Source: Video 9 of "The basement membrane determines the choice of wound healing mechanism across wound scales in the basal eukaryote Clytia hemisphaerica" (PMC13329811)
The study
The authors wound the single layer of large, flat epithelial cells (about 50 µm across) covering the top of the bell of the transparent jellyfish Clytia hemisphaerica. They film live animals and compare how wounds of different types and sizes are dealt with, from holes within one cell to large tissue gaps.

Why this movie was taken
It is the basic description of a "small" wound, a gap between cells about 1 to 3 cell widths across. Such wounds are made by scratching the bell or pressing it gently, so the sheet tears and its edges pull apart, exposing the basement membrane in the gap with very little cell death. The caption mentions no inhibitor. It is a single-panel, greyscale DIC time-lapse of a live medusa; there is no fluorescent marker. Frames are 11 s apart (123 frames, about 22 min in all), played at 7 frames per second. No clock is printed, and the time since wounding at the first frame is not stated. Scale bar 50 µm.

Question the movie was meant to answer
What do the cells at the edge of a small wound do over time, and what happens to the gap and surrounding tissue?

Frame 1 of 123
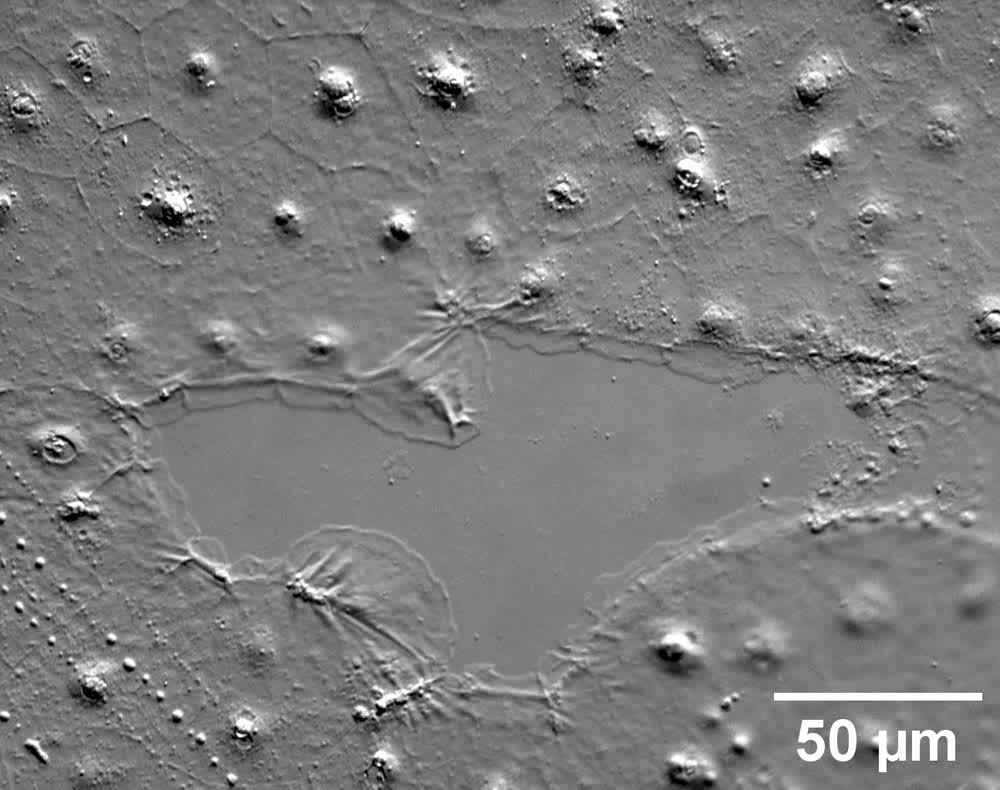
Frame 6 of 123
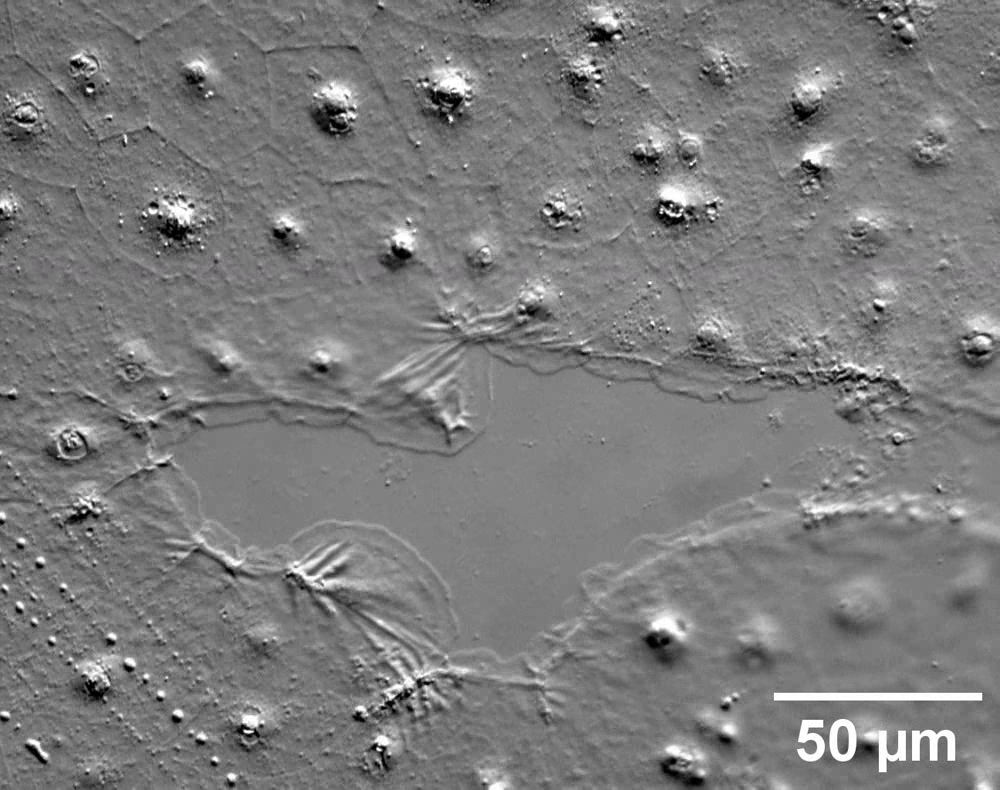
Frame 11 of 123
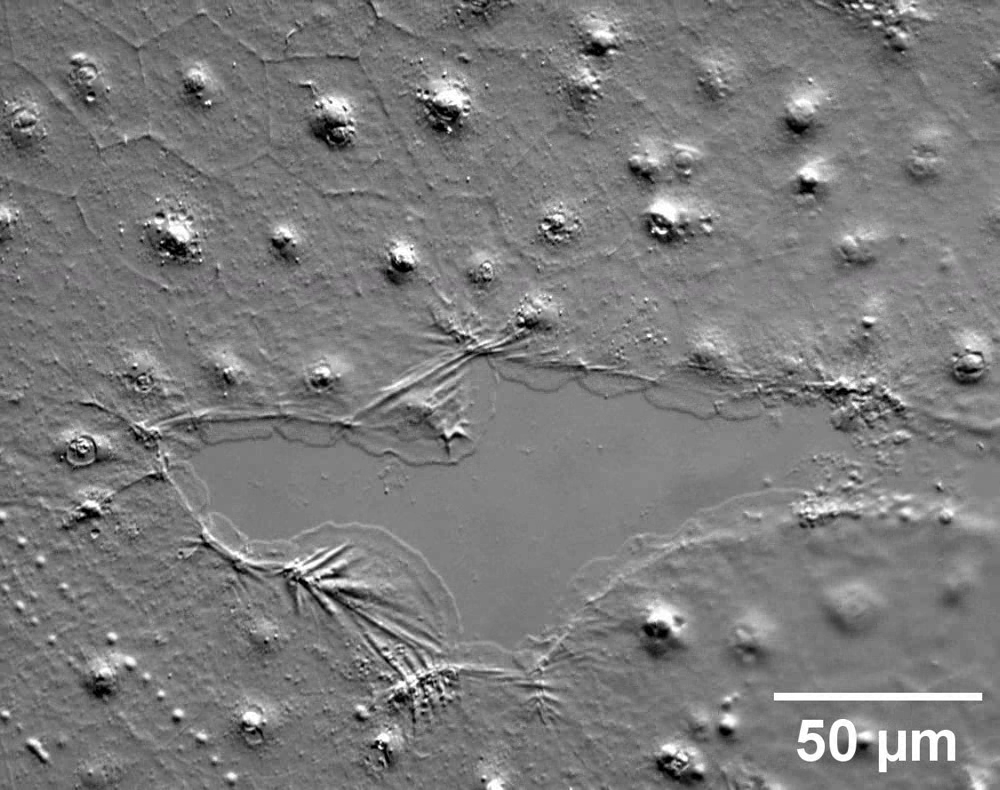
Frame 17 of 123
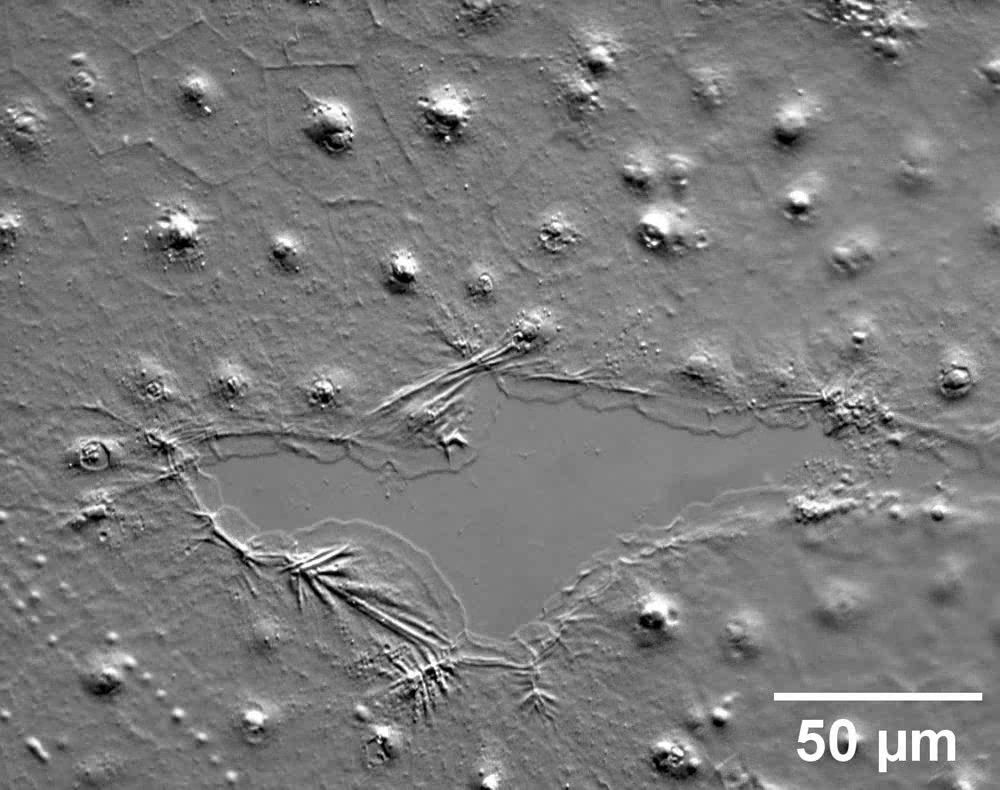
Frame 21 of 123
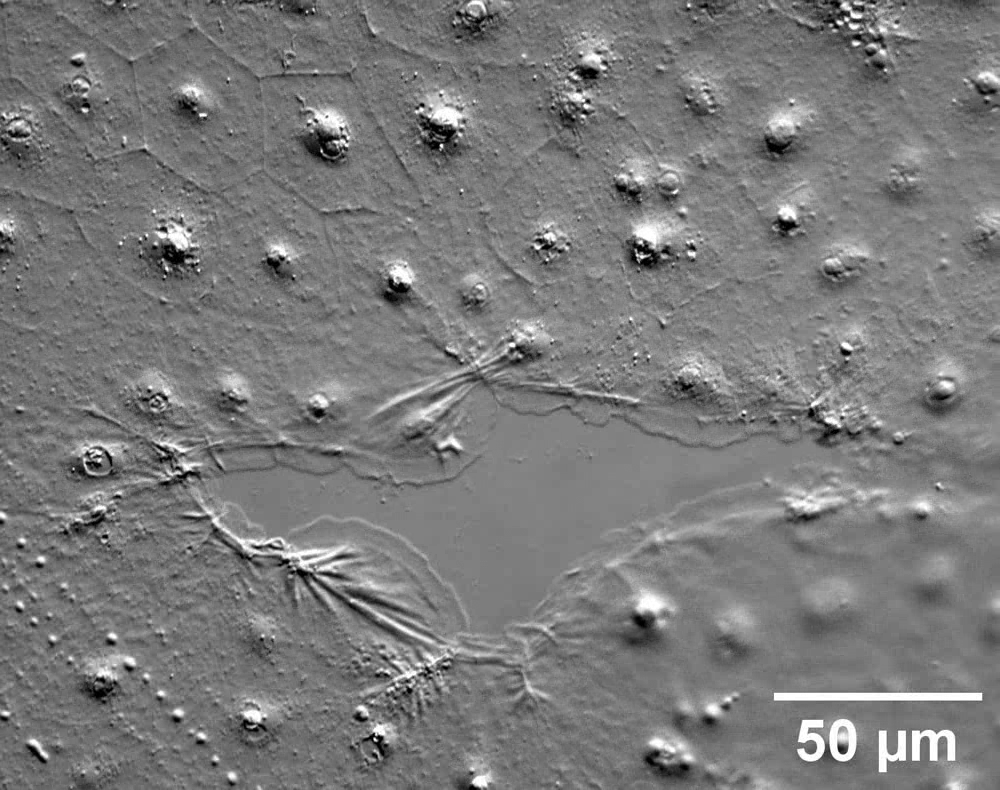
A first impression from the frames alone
End-to-end gathering begins well before most veils meet and stops when the last free edge disappears. Nuclei flanking the ends slide inward during the crawling phase, continue through zippering and nearly stop within one to two minutes of the last visible edges meeting. Earlier Clytia work describes myosin-dependent contraction of zipped seams. Here shortening while much of the margin is still free suggests that tension along the margin overlaps with crawling, and that contact between edges may switch it off. Traction at the ends and geometric convergence are alternatives.

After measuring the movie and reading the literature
Wound ends draw inward before gap closes
While thin cell fronts are still crawling over a small tear in a jellyfish's skin, the two ends of the tear already move towards each other; in this movie about two-thirds of that early movement matches shrinkage of the whole visible sheet, and the rest is bunching of cells near the corners, followed later by contraction in the middle as the edges meet.

First, what could not be tested: no movie here has a myosin reporter, a cut edge or a blebbistatin-treated small wound, so the cause of the gathering is open. And the proposed off-switch failed its only repeat.

What is seen: in the one small wound, the ends move together from the first frames with the gap wide open, whichever of nine anchor pairs is used. The distance falls from 227 to 164 um by frame 84, bottoms at 162 um about two minutes later and then lengthens. Bare membrane falls from about 5,900 to 800 um2 by frame 40.

Much of the early part is not special to the wound. Nine far nuclei predict 10.3% shortening by frame 41 against 15.2% observed, and the top and bottom rows agree. If the wound itself pulls that far tissue, this over-corrects. From frames 50 to 76 the axis loses 11.5% against 3.0% far; by then under 7% of the bare membrane is left, so most wound-specific shortening does come late, as the source paper would expect.

Locally, by frame 21, five of seven marginal pairs, all near corners or flanks, shorten beyond the far value and the two middle pairs do not. But five of nine non-marginal pairs also exceed it, more weakly, and by frame 41 one matches the margin. The strongest case is one upper-left flank, which closes up 17% while its veils are visibly unopposed, against 10% for the nearest pair behind it.

In the large wound S15, left flanks shorten 16-23% by frame 31 with the gap open, while far segments stay within 3%. Three of four middle segments change by 3.5% or less; the fourth shortens 6.3% while open. Its axis mostly plateaus before closure and creeps on afterwards. S14 shows no ends. S11 and S12 show that open margins can shrink under other conditions.

Kamran 2017 already reports myosin-dependent seam contraction along the wound, progressive with zippering, then relaxation. Figures 4-7 and the supplement plot no such length or strain. What remains is narrow: some bunching near corners precedes closure in two of two wounds with ends in view, and precedes local contact in one flank of one wound. That mildly questions the statement that little contraction is evident while lamellipodia are present. Active contraction, traction and dragging by the corner remain untested.

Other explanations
(a) Tension along the whole free margin. FOR: S15 Um-Ur -6.3% by f31 while open, against at most -3.0% in far segments; S11 open wound axis 619 to 436 px without veils, under cytochalasin. AGAINST: 2 of 2 middle pairs in S9 shorten no more than the far sheet to f41 (-7.7, -6.5 v -10.3); 3 of 4 S15 middle segments change by -0.8, +0.7 and -3.5% by f31. As whole-margin claim 15%; limited to corners and flanks 35%.
(b) Contact switches gathering off. FOR: near coincidence in S9. AGAINST: slowing precedes last contact; S9 centre shortens 5% more; S15 axis mostly plateaus from f31 with gap open, then falls another 1.5-2.5% by f66, past closure at about f51-56 by eye. About 10%; running out of slack is equally good.
(c) Sheet shrinkage or drift alone. FOR: two-thirds of the early part. AGAINST: f50-76 excess; in S15 far segments stay within 3% while the ends shorten 7-23%. As sole cause 5%.
(d) Traction by crawling cells or geometric convergence at the corners. Not separable from (a) here; about 30% as contributor.
(e) Tracking, focus or splice artefact. Rejected: smooth tracks, high NCC, one bad frame.

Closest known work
Nearest: PMC5735930 (Kamran 2017, opened). Same animal and wound type: seams contract parallel to wound length, progressively as cells zipper, need myosin II, then relax. It covers the main shortening, its spread and the re-lengthening. Left as new: measured shortening of one free flank before its own veils meet, and a sheet-wide share, against its statement that contraction in crawling wounds is present only after gap closure.
PMC13329811 (source, opened).
PMC10620158 (opened): repeats that tissue contracts once lamellipodia meet.
PMC8126771 (mouse hindbrain neuropore, opened): elongated gap shortens by cable and crawling together, fastest at zippering points; other animal and timescale.
PMC4309897, PMC12527913: abstracts only, not opened.

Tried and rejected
Raw end-to-end distance as evidence of margin tension: far nuclei converge too. Contact as off-switch: not reproduced in S15. My earlier statement that the S15 middle margin is unshortened: true for 3 of 4 segments at best, Um-Ur shortens 6.3%. Margin-only bunching: some non-marginal pairs shorten as much by f41. First gap mask at f1-18 and later mask from f70 failed visually. Automatic gap segmentation mostly failed in S15 and S10; S15 closure was judged by eye, and one S15 group (Ulq) holds a single feature. S12 and S14 were viewed only. S6 (blebbistatin) is micro-wounds and was not opened.

